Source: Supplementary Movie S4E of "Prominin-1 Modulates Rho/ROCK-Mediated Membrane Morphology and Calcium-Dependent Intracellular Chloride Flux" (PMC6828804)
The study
The authors overexpress the five-span membrane protein Prominin-1 (Prom1) and mutant forms in cultured cells to study cell shape, and use mouse embryonic fibroblasts (MEFs) from Prom1 knockout embryos to study chloride inside cells after calcium uptake.

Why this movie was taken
It belongs to a rescue set in which Prom1 knockout MEFs received control plasmid, full-length Prom1 or Prom1-ΔKLAKY (lacking five amino acids near the carboxyl terminus). This file is from the ΔKLAKY set. The supplement lists it as the GFP-channel view, marking transfected cells by the YFP tag, with a paired MQAE movie. The channel is not labelled in the frames and many cells show signal, so it is unsure whether this is the tag or MQAE. MQAE is a dye quenched by chloride: brighter means less chloride. The calcium ionophore A23187 (5 µM) was used to provoke calcium uptake. Live fluorescence, single greyscale panel, 16 frames, probably 1 min apart; no clock printed. Scale bar 10 µm.

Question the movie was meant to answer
Which cells carry Prom1-ΔKLAKY, and how does fluorescence in the cells behave over the recording?

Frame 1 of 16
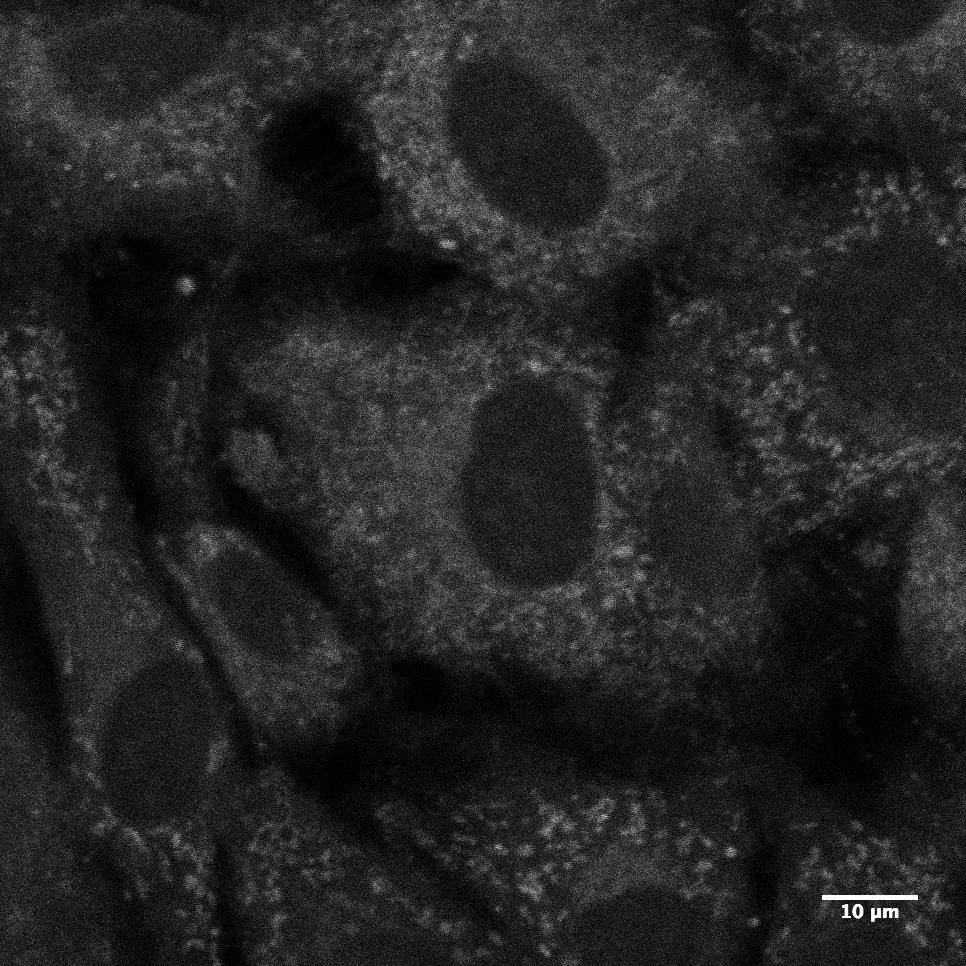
These are Prom1 knockout embryonic fibroblasts, flat adherent cells given Prom1-ΔKLAKY to test whether the protein still works without five residues near its carboxyl terminus. Prom1 normally sits in curved, protruding plasma membrane such as microvilli and filopodia [PMC10967083]. The ionophore A23187 carries calcium across membranes; the rise in cytosolic calcium can open calcium-activated chloride channels, and chloride then moves in or out according to its gradient and the membrane voltage. The experiment asks whether the mutant restores the chloride response that the knockout affects.

Here the cells are well spread and intact, with smooth oval nuclei, about 15 by 22 µm in the central cell. Nearly every cell carries signal, granular around the nucleus and lower within it, as expected of MQAE loaded into the whole culture and concentrated in or between organelles such as mitochondria and endosomes. So although the supplement lists this file as the tag view, it is probably the MQAE view. The paired recording shows the same cells with selective signal: the central cell is strongly labelled, with branched protrusions from its edges, the cell above it has a weaker label beside its nucleus, and part of a third labelled cell enters at the right margin. The central cell is therefore the main ΔKLAKY-positive cell, and most neighbours are untagged comparisons. Differences in brightness between cells may reflect dye loading or thickness, so they do not report chloride directly. Whether ionophore is already present is not shown; this frame is the reference for later change.

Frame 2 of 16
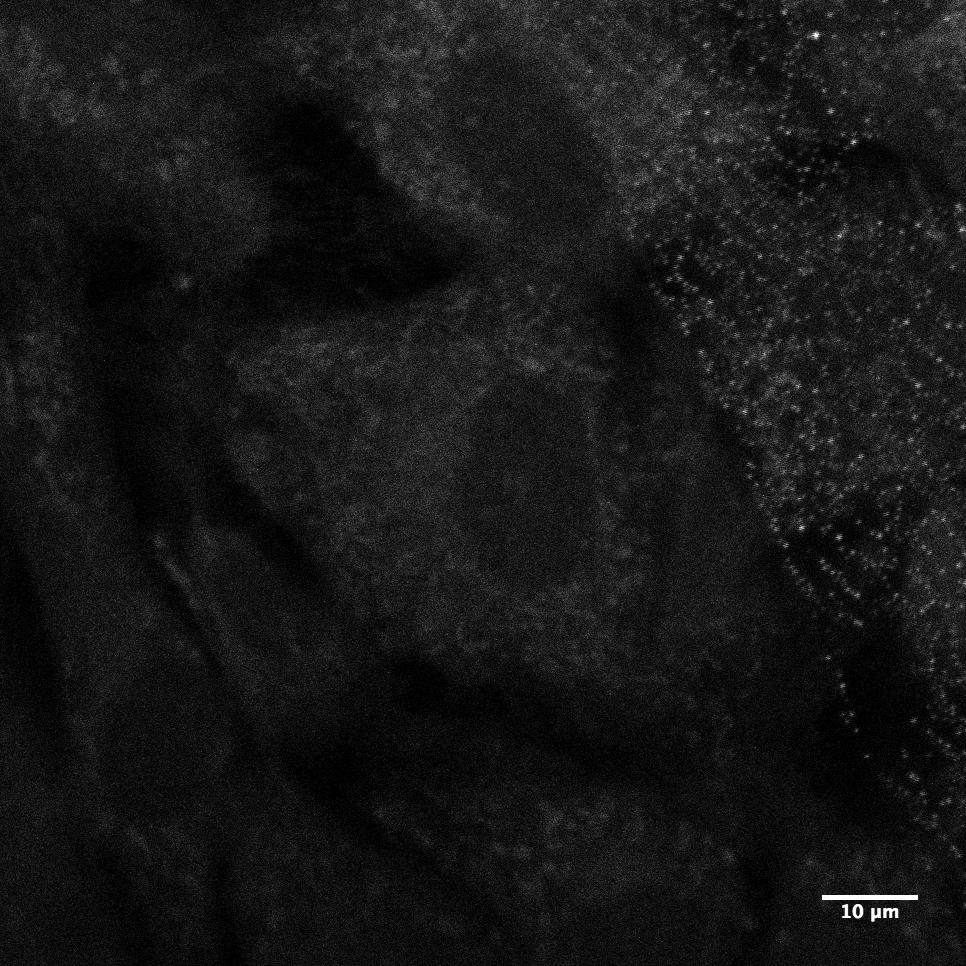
The untagged cell to the right of the ΔKLAKY-positive central cell now shows hundreds of separate puncta, each well under 1 µm across. They spread over its nuclear region and thin margin, and many line up along its curved edge next to the central cell. Because this cell has only background signal in the paired tag view, the puncta are MQAE-bright or autofluorescent structures of a knockout cell, and do not mark Prom1-ΔKLAKY. They are probably small vesicles or membrane pits near its surface; adherent ionophore precipitate is less likely, given the confinement to one outline, but not excluded.

The puncta probably did not all form in this interval, since faint spots already marked part of the curved edge in the first frame. The nuclei of the central cell and its neighbours lose their sharp outlines and the perinuclear granules blur, so the focal plane has moved, probably toward the lower membrane. Diffuse signal falls by nearly half in tagged and untagged cells alike, and the paired tag view also loses its focus on the central cell at this time point. The general dimming thus cannot be read as chloride entry quenching MQAE.

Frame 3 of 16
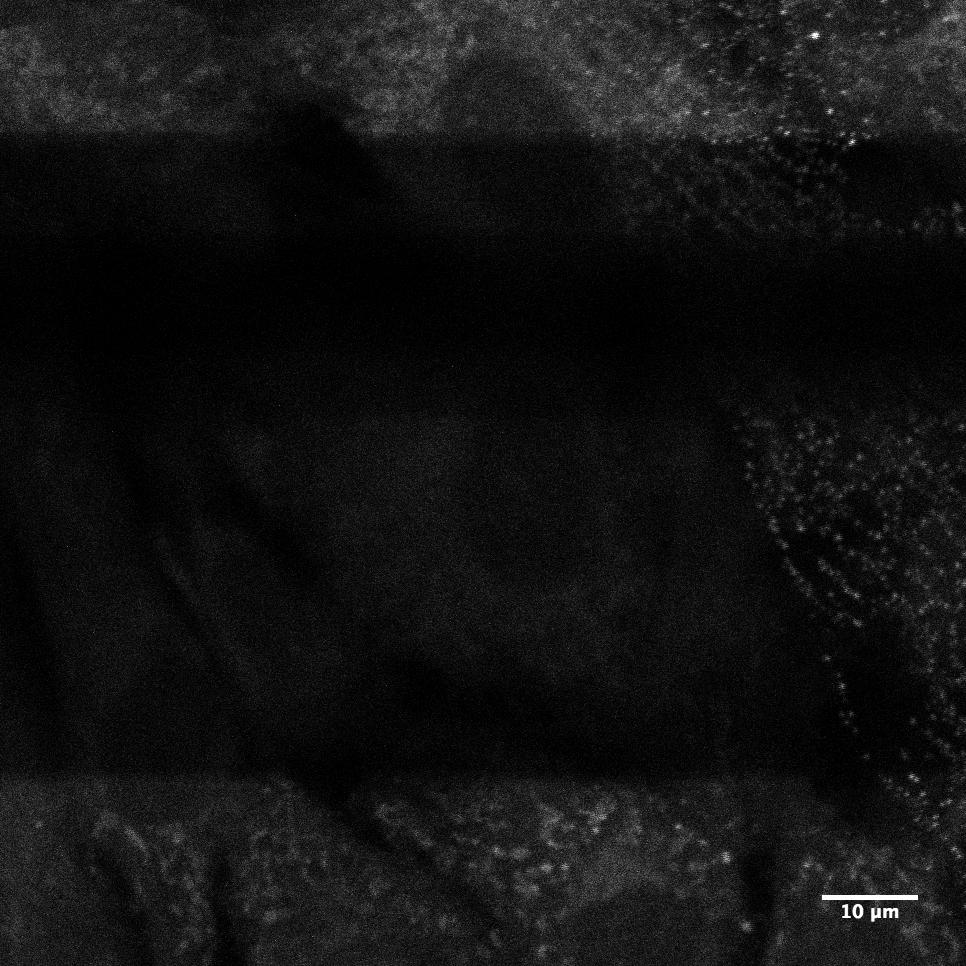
The cells show no readable chloride response in this interval. The loss of signal crosses cells and the gaps between them along straight horizontal boundaries, so focus or detection changed while the image was being scanned, perhaps as ionophore was added. Quenching of MQAE by chloride would follow cell outlines.

The fibroblasts look intact where the signal returns. Cells at the lower edge show crisp granules, about 1 µm or less, gathered around dark nuclei, which fits endosomes, lysosomes or mitochondria brought into focus rather than newly formed.

The untagged punctate neighbour keeps many of its puncta in nearly the same places, including the chain along its curved margin. They stay visible where the central cell's cytoplasm almost vanishes, so they probably lie in a different plane from the perinuclear granules. Their stability favours structures anchored to the membrane or substrate over freely moving vesicles, though stuck precipitate remains possible.

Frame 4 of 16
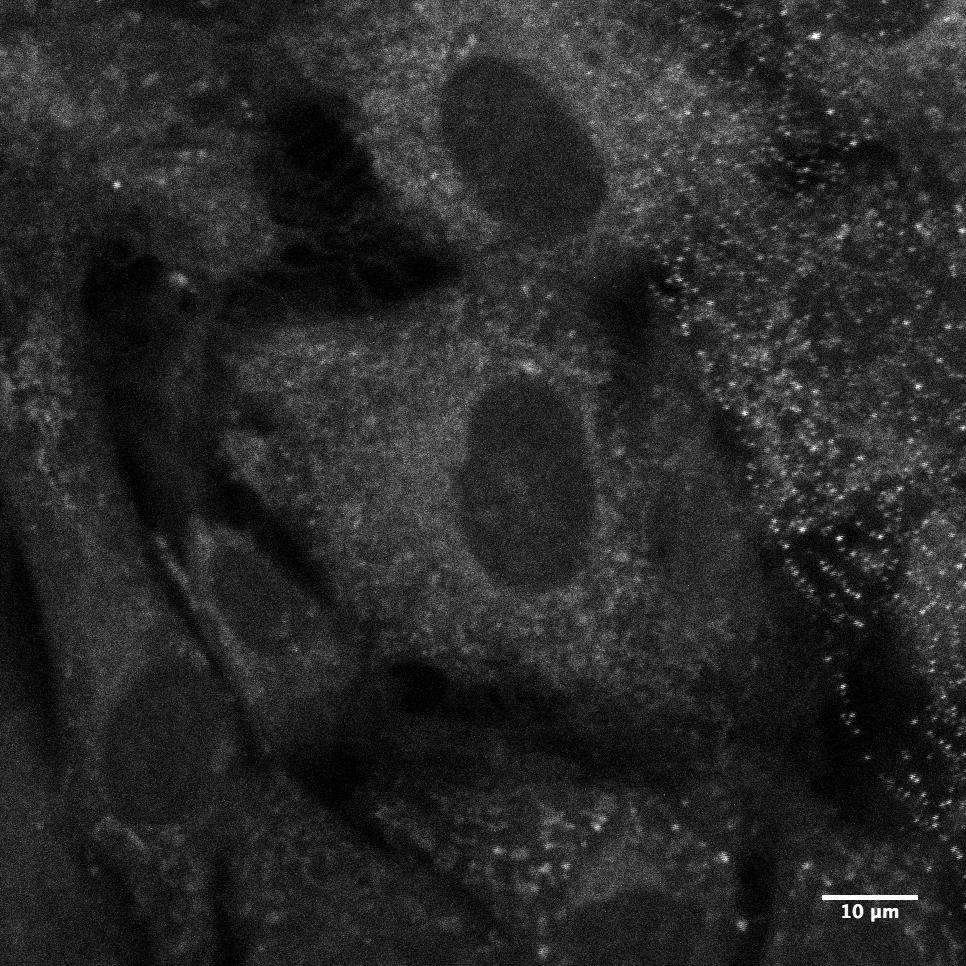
The fibroblasts have come through the disturbed scan intact. The central nucleus is again outlined and about 15 by 22 µm, as in the first frame, so the ΔKLAKY-positive cell shows no obvious nuclear swelling or shrinkage. The granular cytoplasmic signal returns in all the cells together, as expected when focus or detection recovers, and only to about a tenth above its starting level in both the tagged central cell and the untagged cell to its left. It therefore cannot be read as chloride leaving the cells and relieving MQAE quenching.

Many puncta on the untagged neighbour keep their positions, including the marginal chain, which again favours anchored structures. Some cross dark areas with little cytoplasmic signal, and others reach the cytoplasm beside the upper nucleus. These may mark a thin, overlapping cell margin that holds little dye, but they also make confinement to one cell less certain and keep precipitate on cells or substrate plausible. The central tagged cell has no comparable field of puncta, so these structures do not follow expression of the mutant.

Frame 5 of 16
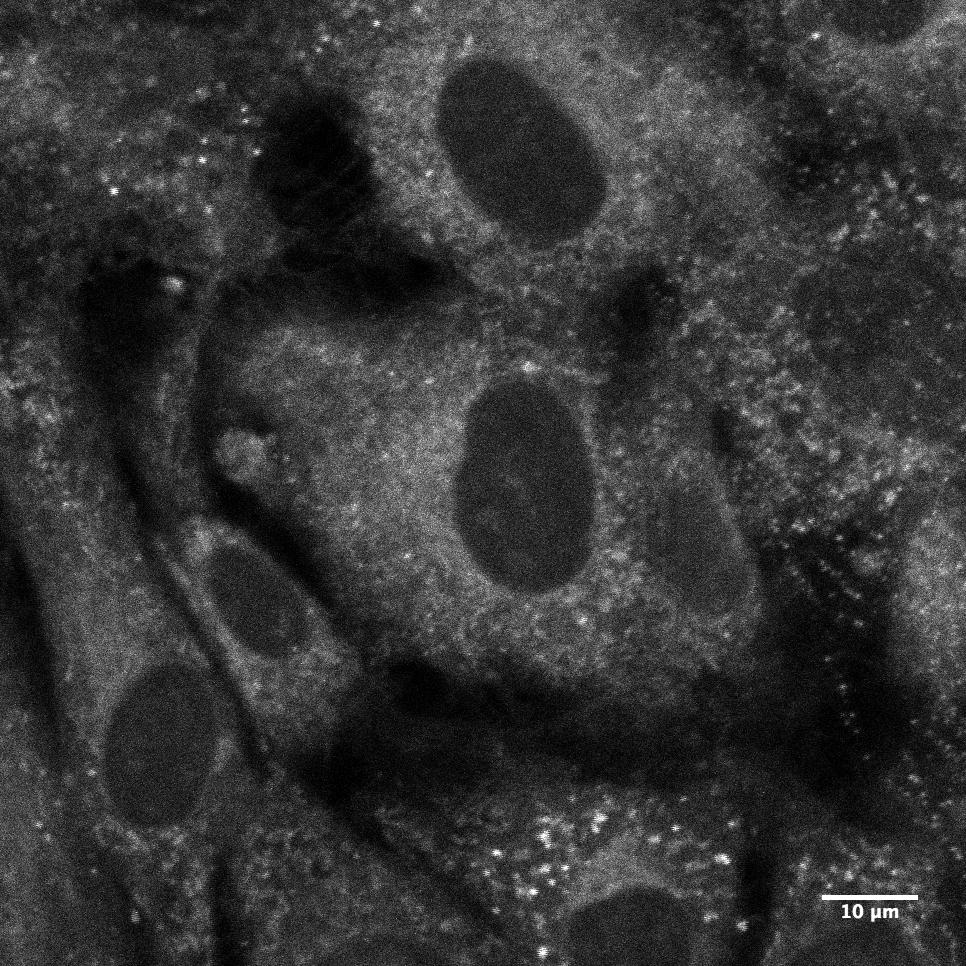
The fibroblasts are now sectioned closer to the middle of their nuclei. Several nuclei sharpen together, including the small one beside the central cell, while cytoplasmic signal rises by about half in the ΔKLAKY-positive central cell and slightly more in the untagged cell to its left. The tag signal in the paired view jumps in the same step, so a focus shift explains most of this rise; any chloride loss relieving MQAE quenching is hidden beneath it. The central nucleus remains about 15 by 22 µm.

The untagged punctate neighbour's puncta dim, by nearly half along the marginal chain, as a faint nuclear outline emerges beneath or above them. Most remain detectable in place, so they probably lie at a different depth, near the cell's upper or lower surface, and were not taken up or released. Surface membrane structures fit this, as does adherent precipitate. Around the lowest nucleus, by contrast, granules stay bright and in place, so they are probably endosomes or lysosomes inside the cell.

The rounded body about 5 µm wide at the central cell's left edge, already present in the first frame, is sharper. It holds MQAE-like signal but little tag, so it is probably not a bleb of the labelled membrane; it may belong to another cell or be a trapped fragment.

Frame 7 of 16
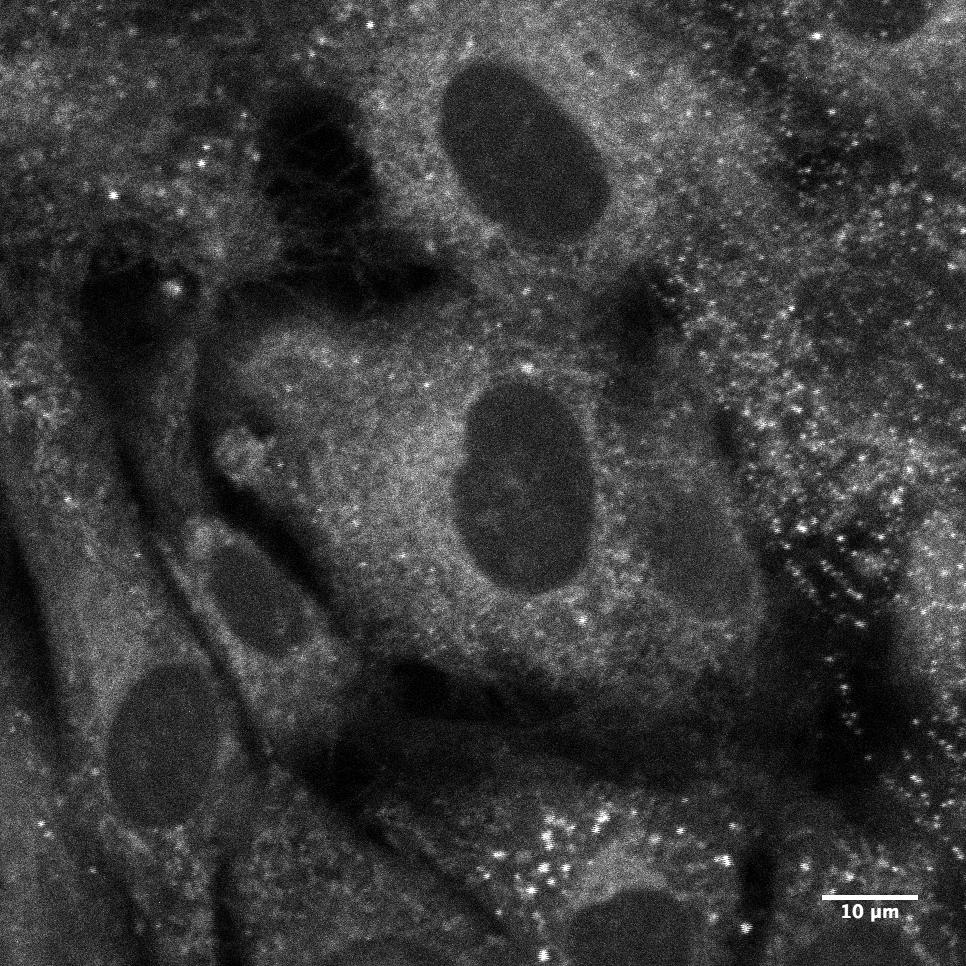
The fibroblasts hold their shape while their MQAE signal rises slowly. Over both steps cytoplasm brightens by about 10% in the ΔKLAKY-positive central cell and 13% in the untagged cell to its left, and their nuclei by about 8–11%. The paired tag signal falls slightly at the same time, so focus and light collection are unlikely to explain it. The direction fits a modest loss of chloride. Chloride should pass nuclear pores, so cytoplasm and nucleus would be expected to rise together; a steady ratio between them does not argue against a response. Continued dye loading or de-esterification could also brighten all cells, and the rise in the untagged cell means it does not depend on the mutant.

The untagged punctate neighbour's puncta brighten evenly over both steps, with the curved marginal chain in nearly its former place, while the small nucleus beside the central cell loses its outline. A slight focus shift back toward the surface explains part of this better than a burst of new vesicles, although the puncta may share the general rise.

The rounded body at the central cell's left edge keeps its size and place. Dynamic blebs in other cells usually expand and retract within a minute or two, so a stable fragment or part of another cell now seems likelier.

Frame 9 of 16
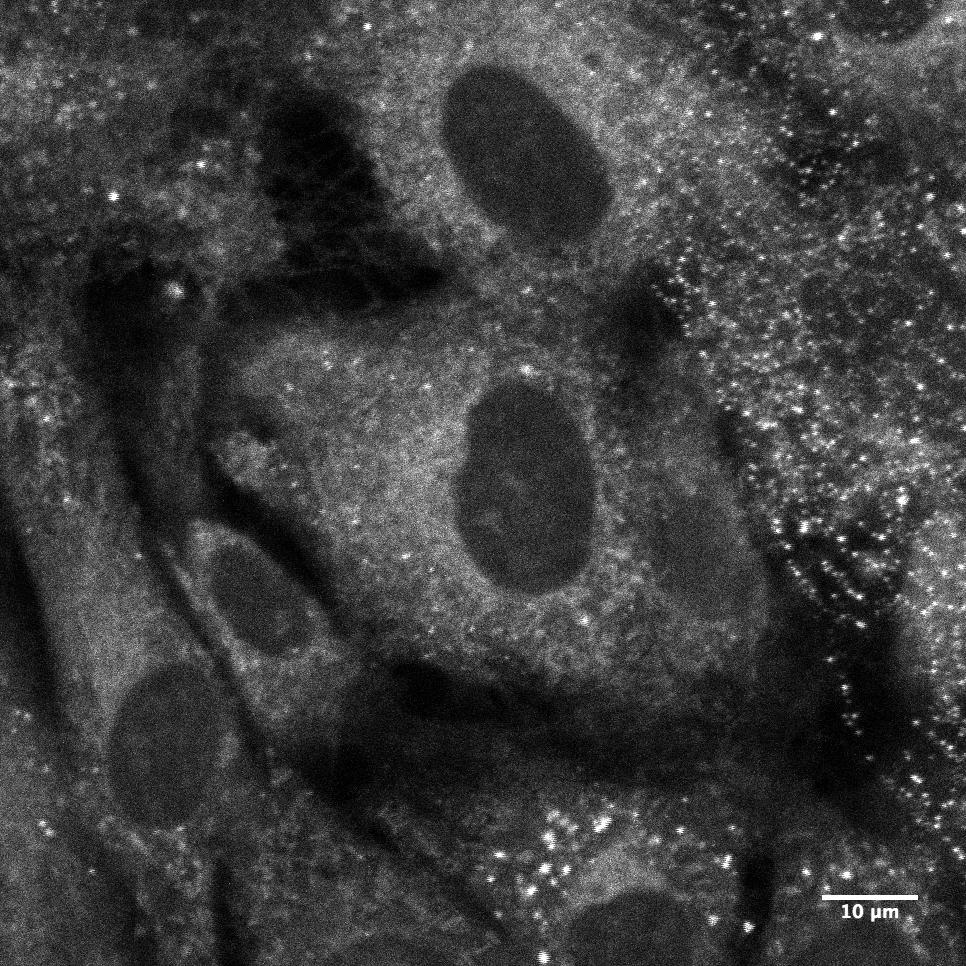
The fibroblasts keep their shape, and the slow MQAE rise is flattening. Cytoplasm in the ΔKLAKY-positive central cell gains only about 4% over both steps and its nucleus about 6%, with about 7% in the cytoplasm of the untagged cell to its left. The paired tag signal slips by about 5%, so the small gain is not explained by better focus. Both large nuclei keep their size.

The untagged punctate neighbour's puncta brighten by about a fifth in each step, while the marginal chain keeps its place. Over the same interval the small nucleus beside the central cell blurs further, and a fine meshwork becomes clearer in the dark gap left of the upper cell. That meshwork is probably thin lamella or retraction fibres near the substrate, so focus may have moved toward the cells' lower surface. The puncta could then be structures at the basal membrane, or precipitate beneath the cells, rather than new vesicles triggered by calcium.

Puncta now also reach well into the cytoplasm near the upper nucleus, so either more than one cell carries them or the punctate cell's thin margin overlaps its neighbour.

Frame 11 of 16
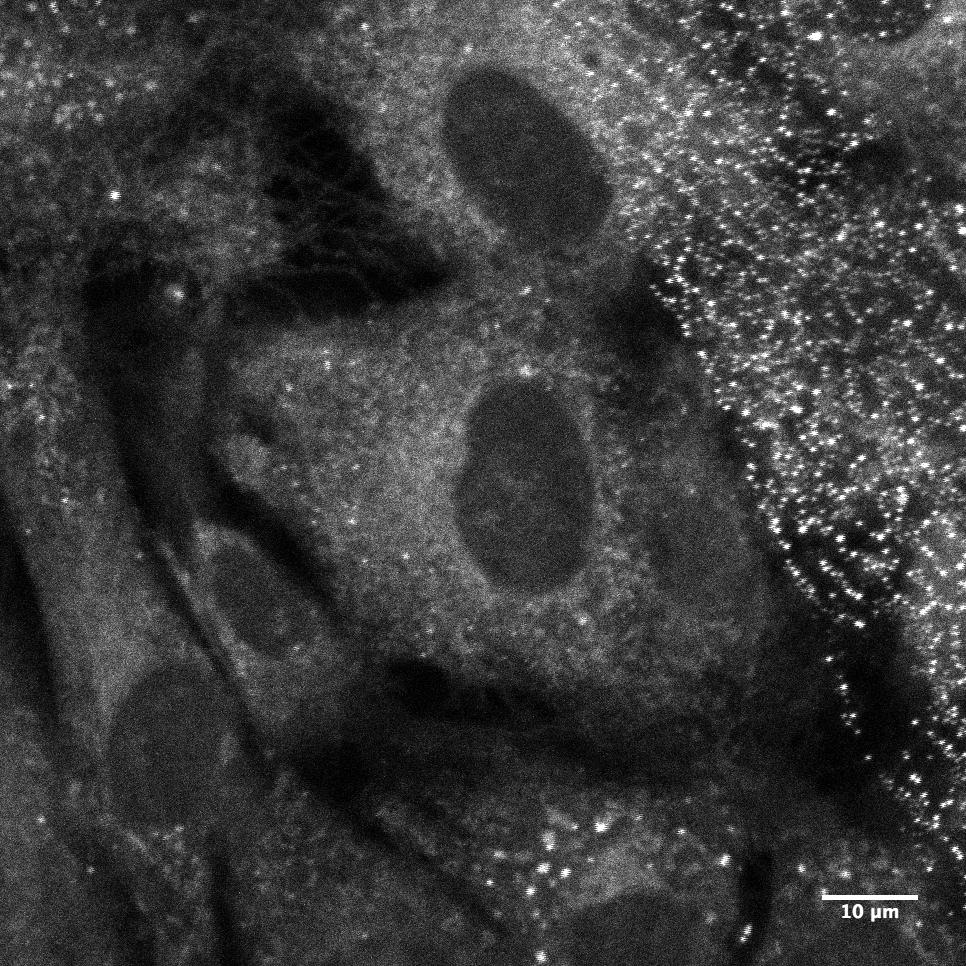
The untagged neighbour now shows a dense field of similar-sized puncta, probably as focus reaches its lower membrane. They brighten by about 60% over both steps, while the small nucleus beside the central cell and the nucleus below it blur, the bright granules around the lowest nucleus fade, and the meshwork in the upper gap stays distinct. The paired tag signal of the central cell falls by about a quarter in the same interval, which supports a focus change.

The puncta end along a long, smooth curve beside the central cell, and the marginal chain holds its position. Precipitate would be unlikely to respect such an edge, so the field probably follows one cell's membrane; puncta next to the upper nucleus may belong to a thin margin overlapping that cell, although the upper limit remains unclear. With almost no tag here, Prom1 clusters are not the explanation. Caveolae, clathrin structures or small dye-holding endosomes are alternatives, but ordinary clathrin pits usually last only about a minute or so.

The central nucleus keeps its size. Cytoplasmic MQAE dips by about 10% in the central cell and slightly less in the left-hand cell, less than the tag does, while nuclear signal does not fall in the central cell, so this is defocus and not chloride entry.

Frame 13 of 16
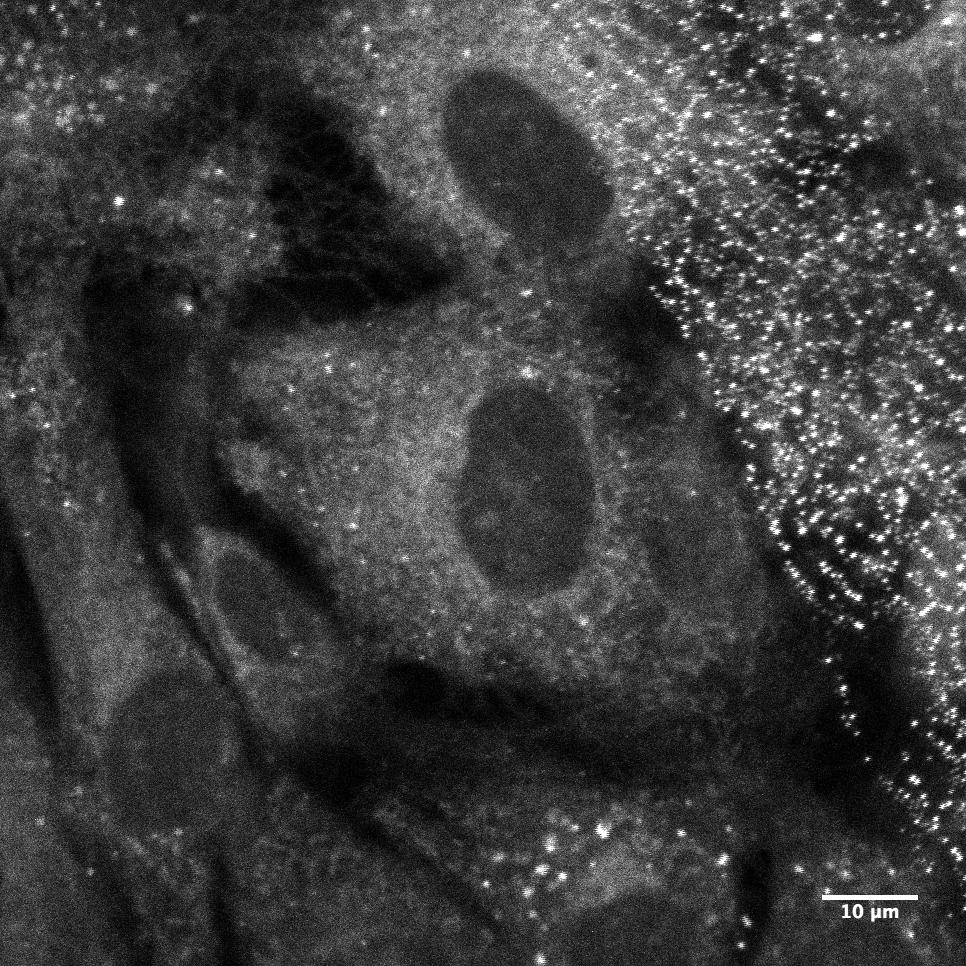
The fibroblasts show only slow, local movement, and their MQAE signal edges up again. Cytoplasm in the ΔKLAKY-positive central cell gains about 4% over both steps and its nucleus about 7%, while the paired tag signal drops by about a tenth. The central nucleus keeps its size.

The dense puncta on the untagged neighbour, including the marginal chain, shift only about 0.1–0.2 µm over both steps, no more than the field as a whole. Elsewhere, small bodies are mobile. In the narrow dark strip beside the lowest cell, two touching bodies about 1 µm apart separate to about 2.4 µm. Opposite displacements cannot be stage drift, so these are probably vesicles moving independently. At the upper end of the left gap, a bright granule moves about 1.7 µm, mostly in the last step, while nearby granules and cytoplasm shift less. Slow flow of the local cell margin, plus some vesicle transport, would explain this.

The contrast supports anchored structures over freely moving endosomes on the punctate cell. Since that cell is untagged, the anchoring says nothing about how the mutant protein behaves.

